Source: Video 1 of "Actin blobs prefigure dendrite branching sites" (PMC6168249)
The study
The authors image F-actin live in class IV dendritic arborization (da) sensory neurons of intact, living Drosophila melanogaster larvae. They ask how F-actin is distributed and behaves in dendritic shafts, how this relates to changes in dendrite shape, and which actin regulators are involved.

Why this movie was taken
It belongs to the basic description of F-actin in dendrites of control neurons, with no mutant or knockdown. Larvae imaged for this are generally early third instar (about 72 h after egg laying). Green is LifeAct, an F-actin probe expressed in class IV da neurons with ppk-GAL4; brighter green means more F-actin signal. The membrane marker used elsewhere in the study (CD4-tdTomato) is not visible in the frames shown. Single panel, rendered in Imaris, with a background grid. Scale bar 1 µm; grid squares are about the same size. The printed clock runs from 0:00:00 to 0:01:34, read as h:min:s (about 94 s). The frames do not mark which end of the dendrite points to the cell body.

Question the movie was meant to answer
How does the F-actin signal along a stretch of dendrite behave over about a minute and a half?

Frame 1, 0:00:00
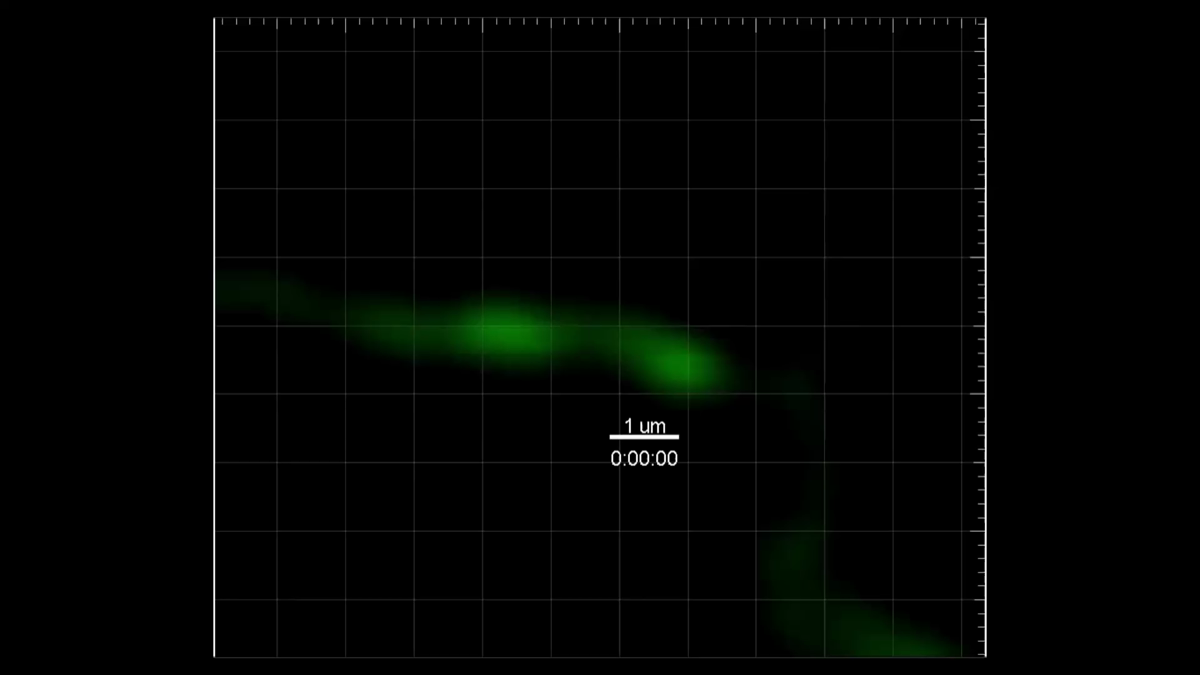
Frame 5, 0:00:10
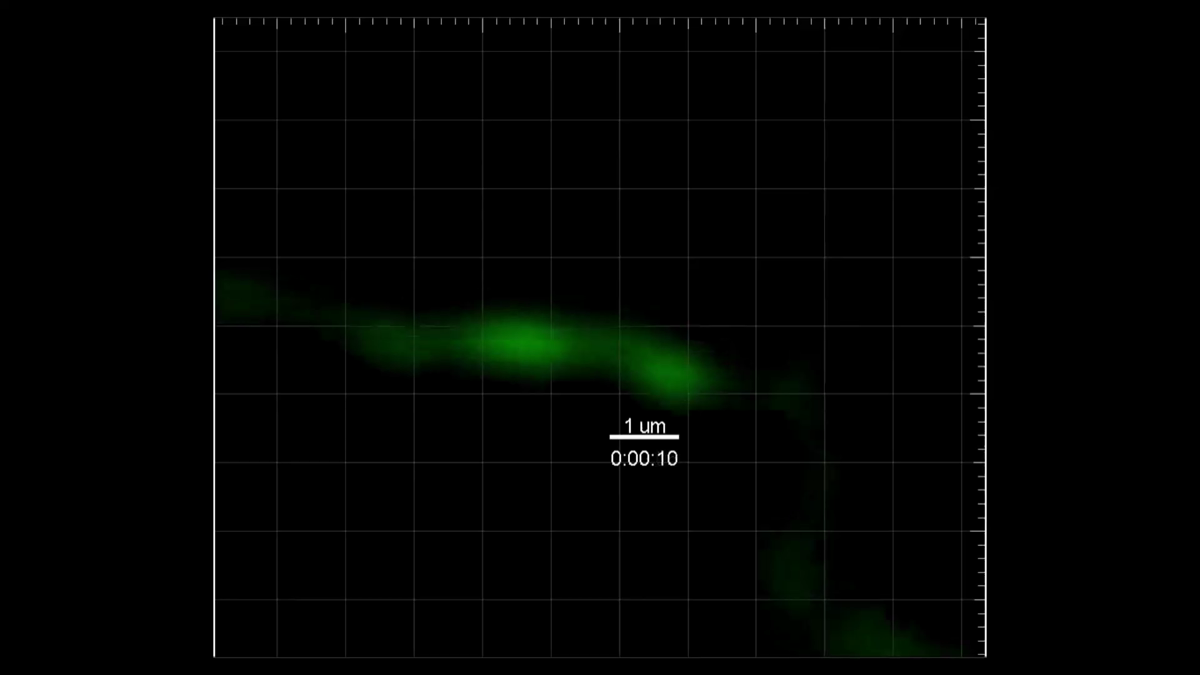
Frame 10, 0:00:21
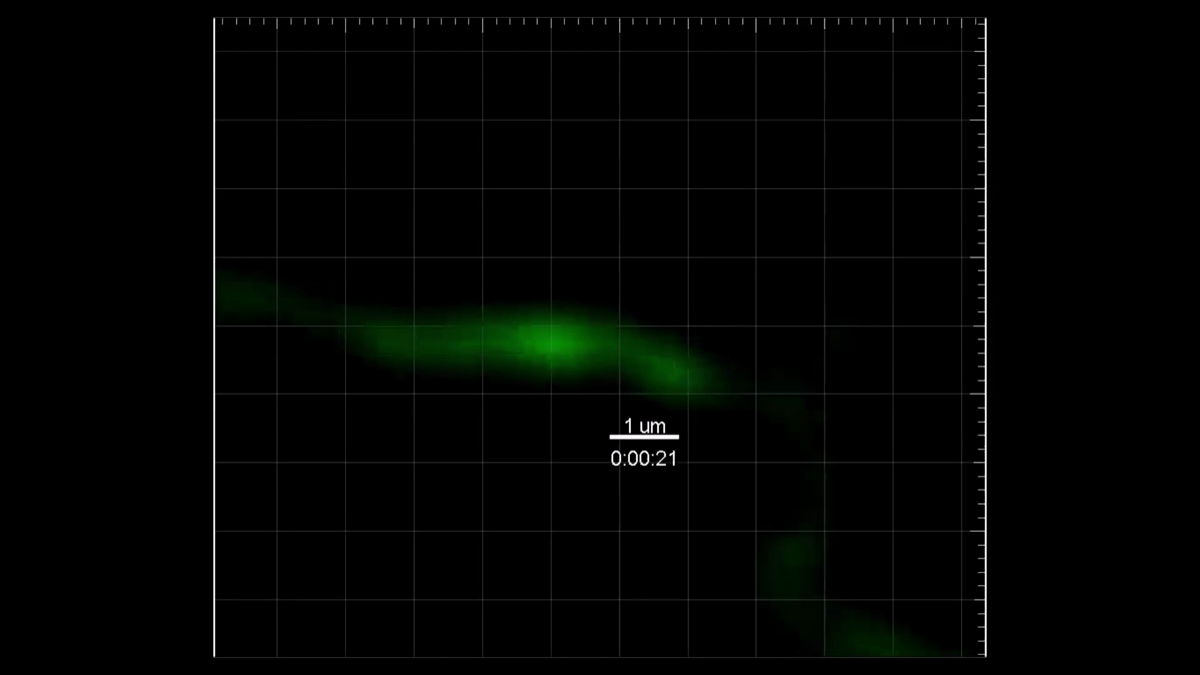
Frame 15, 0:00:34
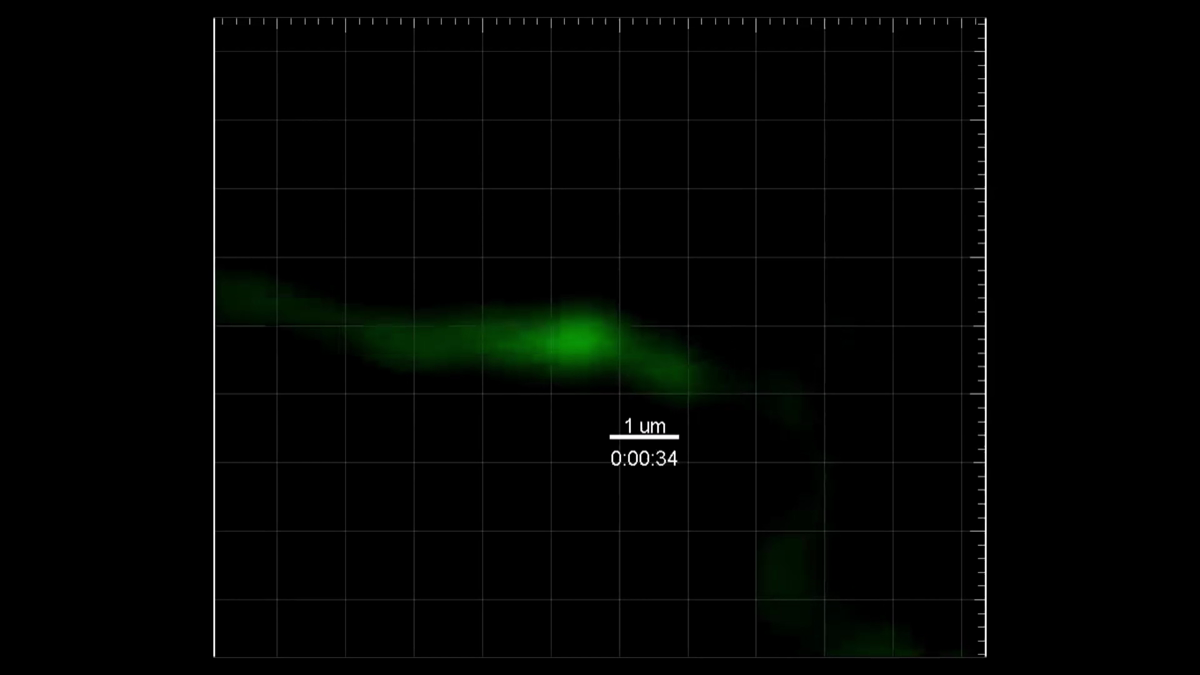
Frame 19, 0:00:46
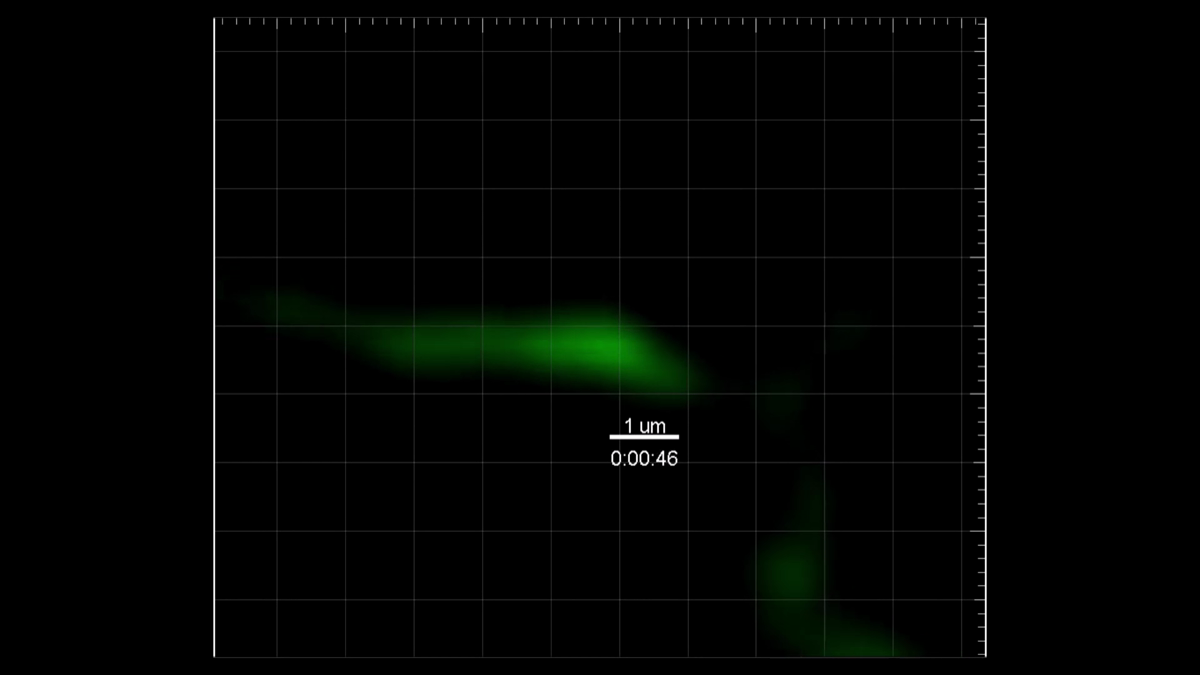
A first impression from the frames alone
An F-actin domain travels about 2 µm along a nearly fixed dendrite and fuses with a second domain. Seen: the larger LifeAct peak advances in one direction for about a minute at roughly 2 µm/min. Its rear margin follows, so this is not only forward growth. The gap to the smaller domain fills from about 0:37, and one zone remains. The curve and flanking shaft shift only a few tenths of a micrometre. Inference: the domain behaves like a self-propagating assembly/disassembly wave or a carried filament mass. The pools add together. Colliding excitable waves usually annihilate because each leaves a refractory zone, so addition argues against two ordinary waves, though the smaller pool hardly moved and may not have been a wave. The background does not say that F-actin pools move or fuse.

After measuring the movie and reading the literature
One actin clump grows as its neighbour fades
In a living fly nerve-cell branch, one clump of actin filaments slides about 2 µm in a minute towards a second clump, which loses most of its signal before the first arrives, while the final clump holds about as much signal as the two together; the sliding, and merging of such clumps in general, were already reported by the authors.

The first reader saw a bright F-actin zone travel about 2 µm along a dendrite and fuse with a second, and took the adding of pools as evidence against ordinary actin waves.

The travel is real. The larger peak moves from 4.33 to 6.38 µm in 64 s, at 1.92 µm/min, its rear margin follows, and it then stalls. Shaft and side branch move 0.3 µm or less, so drift cannot explain it. Signal is neither saturated nor bleaching.

The fusion needs restating. Both zones start equally bright, but the second fades before the first arrives: its area above the shaft drops from 57 to about 5 units by 25-28 s with the peaks still about 1.5 µm apart. Fixed windows agree, and the same measurement on simulated fusion of two intact zones shows no such fall, while a simulated fading partner reproduces it. On amount the reader is right: total signal is steady to 58 s (198 ± 8), and the final zone holds about as much above the shaft (105-121) as both did at the start (100-114). So in this one event the amounts add, but not by two intact masses meeting. The second pool shrinks while the first grows at a similar rate. Transfer, competition and coincidence remain open: short-term fluctuations are only weakly opposed (-0.28), and no marked actin, membrane or volume signal exists to test cause.

The wave argument is therefore weakened. In fibroblast dorsal ruffles facing fronts vanish before contact, and one pulse survives 21% of collisions. Steady total signal does not specially favour a wave either.

The source paper already names these 'actin blobs', reports two-way travel at a mean of 1.4 µm/min, splitting, and merging of two blobs (Fig. 2C, Video 8). This event appears as Fig. 1C and C', rotated, with the second blob dimming, uncommented in what I read. Travel shows in 4 of 4 further single-dendrite movies. One of the four, Video 8, holds an encounter with a similar fall and rise, but at 23 s per frame it does not count as a repeat. Moving blobs are reported as rare in G15S and tsr-RNAi, with normal speed; I did not track Video 10.

Verdict: movement confirmed and published; merging in general published; collision of intact pools not supported here. The early loss of the second blob at steady total is a modest lead from one event. Fast imaging of many encounters with the resident blob photoconverted and a membrane marker would settle it.

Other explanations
1) Two intact filament masses colliding and adding (about 10%). Against: the second peak falls before contact, and simulated additive fusion does not show that fall. For: final area and final peak fit the sum. 
2) Net transfer, or competition for a limited pool, a sub-case of the preferred reading (about 25%). For: steady total, opposite slopes. Against: frame-to-frame anticorrelation after detrending is weak (-0.28, 12 points); one event; no marked actin. 
3) Wave-like annihilation ahead of contact with one survivor (about 10-15%, overlaps 2). For: known for dorsal ruffles. Against: total signal is kept rather than lost, and no refractory gap is seen. The reader's argument against waves is therefore weakened, not reversed. 
4) Travelling swelling (about 10%). Width at the blob is about 0.60 against 0.50-0.55 µm, near the blur limit; no membrane channel here. Fig. 1B shows LifeAct/tdTomato peaks in another dendrite. 
5) Drift or focus (under 5% for travel; not fully excluded for the fading). Landmarks stay within 0.3 µm; width at the fading spot falls 0.58 -> 0.53 µm where defocus should widen it.

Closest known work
PMC6168249 (source, opened): the nearest. Same moving, splitting and merging blobs. Left over: the second blob's loss before contact with total kept, plotted in Fig. 1C' but not discussed in what I read. 
PMC4289068 (opened at passages): fibroblast dorsal-ruffle waves; facing fronts annihilate about 12 µm before contact while the remaining parts merge, 21% of pulse collisions leave one survivor, and a limited species is discussed. Similar encounter outcome; different cell, scale and speed. 
PMC8534399 (opened at passages): review restating slow moving actin patches; no fusion in the passages read. 
PMC12516318, PMC6669925, PMC4805541: search abstracts only; no blob encounters there. 
PMC6168268 (commentary): tried, not available.

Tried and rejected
My first draft used the final peak being below the sum of the starting peaks as evidence against additive fusion. The simulation refutes that argument (additive gives the same peak), so it is withdrawn. Two-Gaussian tracking after about 30 s rejected. Automatic peak lists for V4 and V5 unusable; their kymographs were read by eye. V8 is the same series shown twice, so only the first pass counts. Searches found no closer neuronal case.

